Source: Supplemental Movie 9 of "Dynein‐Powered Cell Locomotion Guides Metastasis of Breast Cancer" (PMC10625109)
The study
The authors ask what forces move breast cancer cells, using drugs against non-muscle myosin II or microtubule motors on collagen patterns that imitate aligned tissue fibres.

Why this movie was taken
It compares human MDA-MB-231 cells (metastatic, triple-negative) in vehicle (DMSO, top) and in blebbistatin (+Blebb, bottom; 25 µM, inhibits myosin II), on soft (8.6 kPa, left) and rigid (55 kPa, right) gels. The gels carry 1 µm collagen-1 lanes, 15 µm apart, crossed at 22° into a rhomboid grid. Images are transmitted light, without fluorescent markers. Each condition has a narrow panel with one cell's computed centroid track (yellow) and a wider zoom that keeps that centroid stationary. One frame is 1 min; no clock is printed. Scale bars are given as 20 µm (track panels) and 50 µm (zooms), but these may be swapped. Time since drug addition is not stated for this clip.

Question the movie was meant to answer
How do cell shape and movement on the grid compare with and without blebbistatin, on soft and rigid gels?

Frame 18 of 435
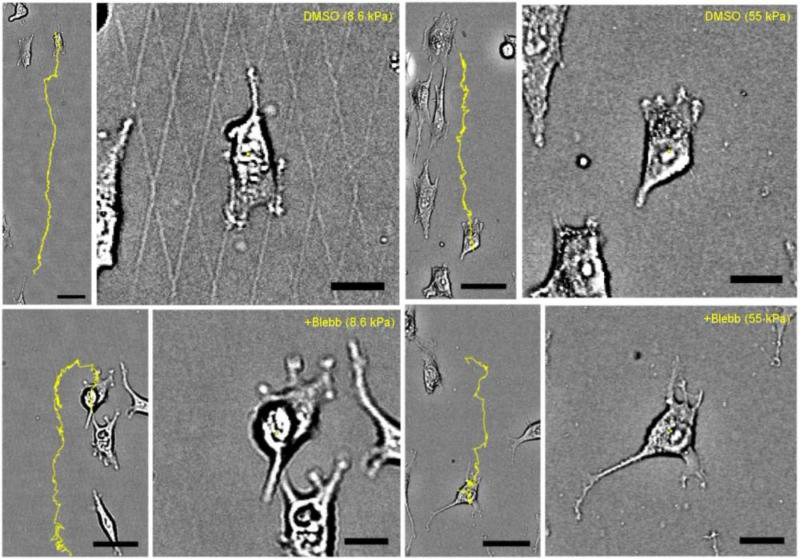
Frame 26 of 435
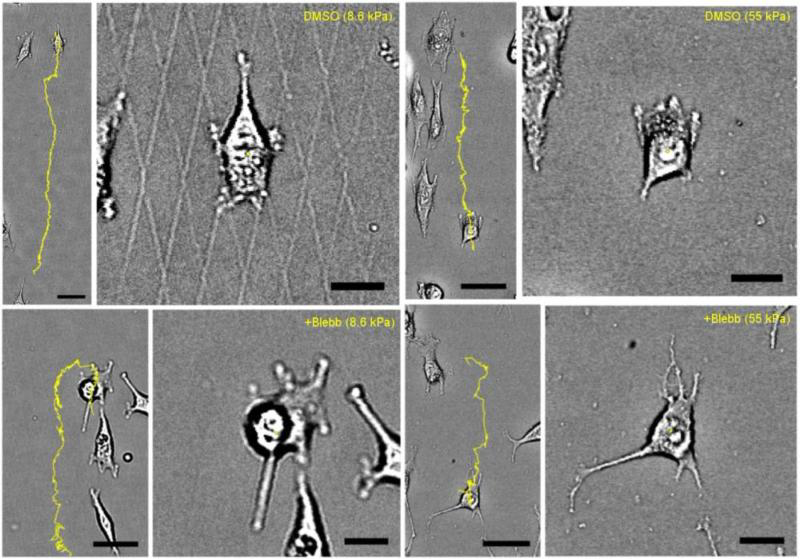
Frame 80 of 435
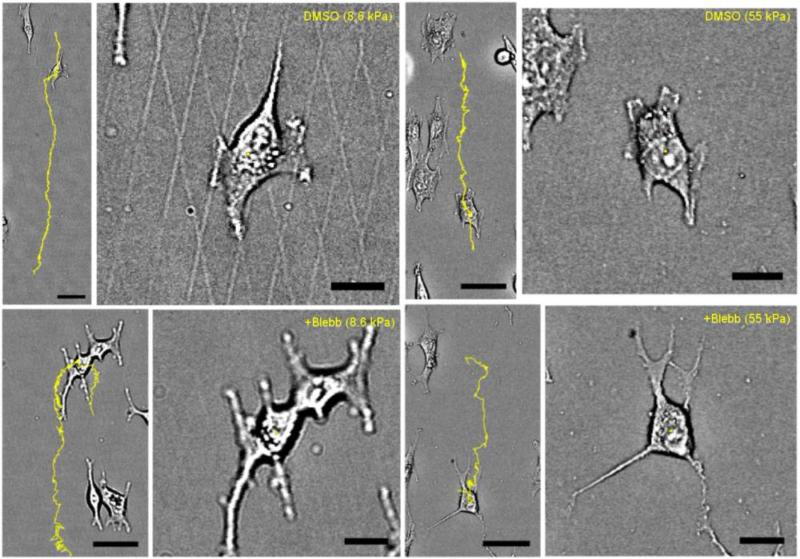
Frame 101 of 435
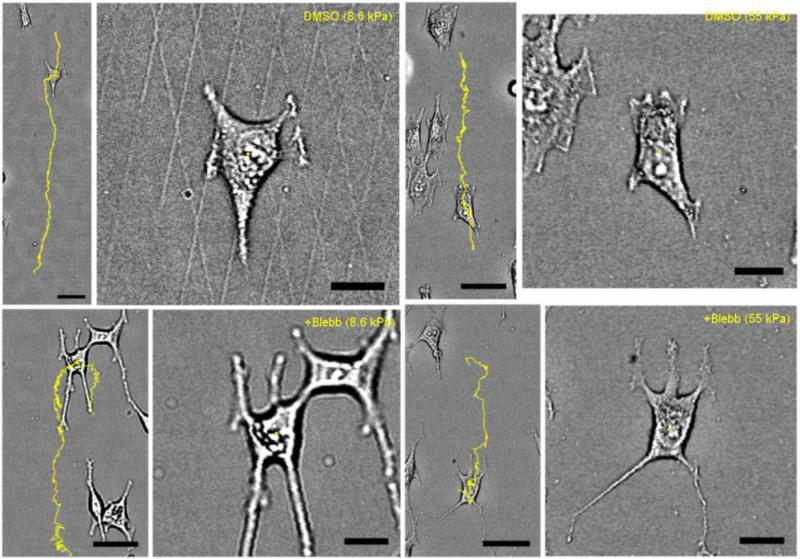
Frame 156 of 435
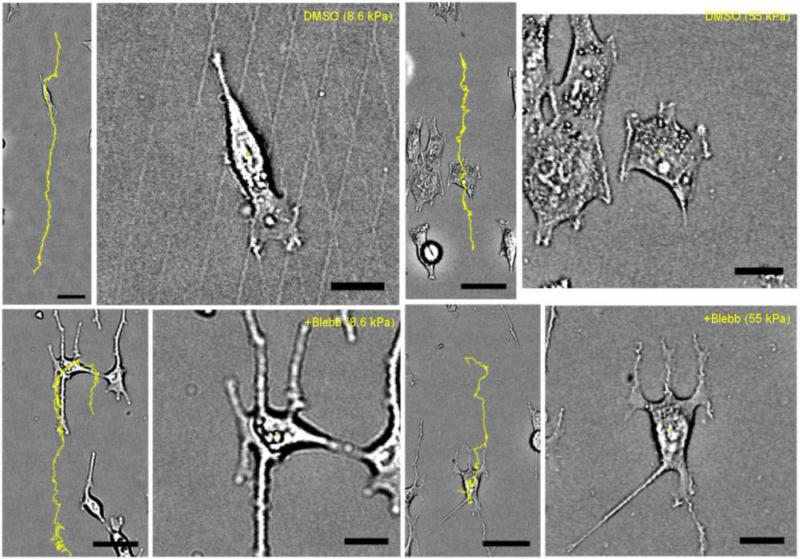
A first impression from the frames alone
The rear anchor swaps repeatedly between the left and right flank, like a waddling or two-legged gait. Frames: the dominant rear taper is on the left at 18-50, right at 75-112, left at 125, right at 137-156, left at 162, left again at 196-211, right at 217-224, shared by both corners at 227-236, left at 249-273, and right at 286. A new side often takes over within a sample or two of the old taper letting go. The centroid track is also visibly serrated. Established: fast fish keratocytes can show left and right rear retraction out of phase, mechanically coupled through the cell body. Inference: when one corner on an outer lane lets go, myosin-generated tension passes to the opposite corner, which becomes the next tail and then fails. The 15 µm lanes may set the two 'feet'. My notes described corner release but not side alternation. The intervals are irregular, and with two corners some alternation is expected by chance.

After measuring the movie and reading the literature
Cancer cell's tail irregularly swaps left and right
In one filmed breast cancer cell crawling along a grid of sticky lanes, the trailing tail changed flank 10 to 12 times at irregular intervals, and nothing measured shows a true two-legged rhythm.

A gait needs tests that either failed or could not be run. Left and right rear corners are not anticorrelated, succession to the opposite side is not clearly above chance, and load transfer needs traction data that do not exist here.

What is seen, in one cell, is real. The vehicle-treated MDA-MB-231 cell on the rigid grid climbs for 435 minutes with prongs in front and a tail behind. The tail changes flank 10 or 12 times, depending on the scoring rule, with dwells of 7 to 53 minutes, then 110 minutes on the left just outside the reported window. Four releases are abrupt: a tail is present at 114 and gone at 115, and likewise at 134-135, 215-216 and 225-226. Two registrations agree on the movement and no frames are duplicated.

Dominance with two sides must alternate, so the telling question is where the next tail arises. Of about ten releases, six are clearly followed by the opposite side and up to eight with generous counting (p 0.38 to 0.05). A left tail followed a left tail near 26-34, a central tail let go at 308, and after 226 there was no tail for ten minutes. The anticorrelation test is weak, because the whole rear sometimes advances together and it has no positive control. The serrated centroid track does not follow tail side.

The simplest reading is sequential release of several footholds. In three of four abrupt releases the opposite corner was already planted. In four of five measured releases its tip then stayed nearly still while the body moved on and drew it out; at 216 it did not. Body speed rose clearly after four of nine releases, not after the others, and fell after 226. Lane attachment, myosin tension and the cause of release are inference.

Repeatability is thin. In the one testable other movie, two rigid-gel cells changed side 6 and 4 times, one reversing and one with a mainly central tail. The soft vehicle cell in this movie gave 12 crossings, noisy and left-biased, so the behaviour is not special to rigid gel. The blebbistatin cell was not scored.

The source paper's text, Figure 3 and supplementary legends treat speed, displacement and direction, not tail side; S1, S2, S7 and Figure 2 were not opened as images. The nearest paper opened models sudden protrusion failure under force on fibres. A keratocyte "bipedal" paper, seen only as a citation, could not be opened. This is a real but ordinary single-cell example.

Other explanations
1) Mechanically coupled two-legged gait, load passing to the other corner (about 10%). For: 6-8 of about 10 releases are followed by the opposite side (p = 0.38 to 0.05 against a coin). Against: no L/R anticorrelation (limited power because the whole rear sometimes advances together), irregular dwells, same-side and central successors, 110 min without a swap. The decisive test, traction force, cannot be run. Passive load sharing fits the favoured explanation too and is not excluded.
2) Random rear-corner choice (about 15%). For: the succession count is not clearly better than chance. Against: in 3 of 4 abrupt cases the successor is the corner already present.
3) Artefact of centroid stabilisation or masking (<3%). Against: visible by eye and two registrations agree. Some brief flips are near-ties.
4) Neighbour contact biases the side: cells lie to the left around 155-215. Not tested; swaps also occur when neighbours are distant.

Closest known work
Nearest paper opened: PMC5809563 (search terms only), glioblastoma on 1D/2D nanofibres; its model has force-increased unbinding, and sudden protrusion failure displaces the cell. Same mechanism class; the passage read gives no left/right order.
PMC3086868 (opened at search terms only), keratocyte shape and adhesion; the terms hit only its reference list, which cites Barnhart et al. 2010, "Bipedal locomotion in crawling cells". That paper was not found or opened; from memory, untested, it reports out-of-phase left/right rear retraction in keratocytes and would be the closest idea.
PMC10881163 (abstract only): fibroblasts show irregular, abrupt retraction of a narrow trailing edge.
PMC6863396 (abstract only): membrane tension and rear retraction.
Left as new: only the irregular side sequence in one MDA-MB-231 cell on a collagen grid.

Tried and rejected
First segmentation had a halo and merged neighbours; raised and re-cut, merged frames dropped and read by eye. Lag-1 background registration had weak peaks and was replaced by zoom-to-track matching (lowest match score 0.27, 5th percentile 0.59). Corner anticorrelation found nothing and has no positive control, so it is weak evidence of absence. Serrated track as evidence of waddling failed. Side-succession counts are not clearly above chance. Movie 2 too slow to score. Not run: many-cell statistics, blebbistatin comparison, traction.

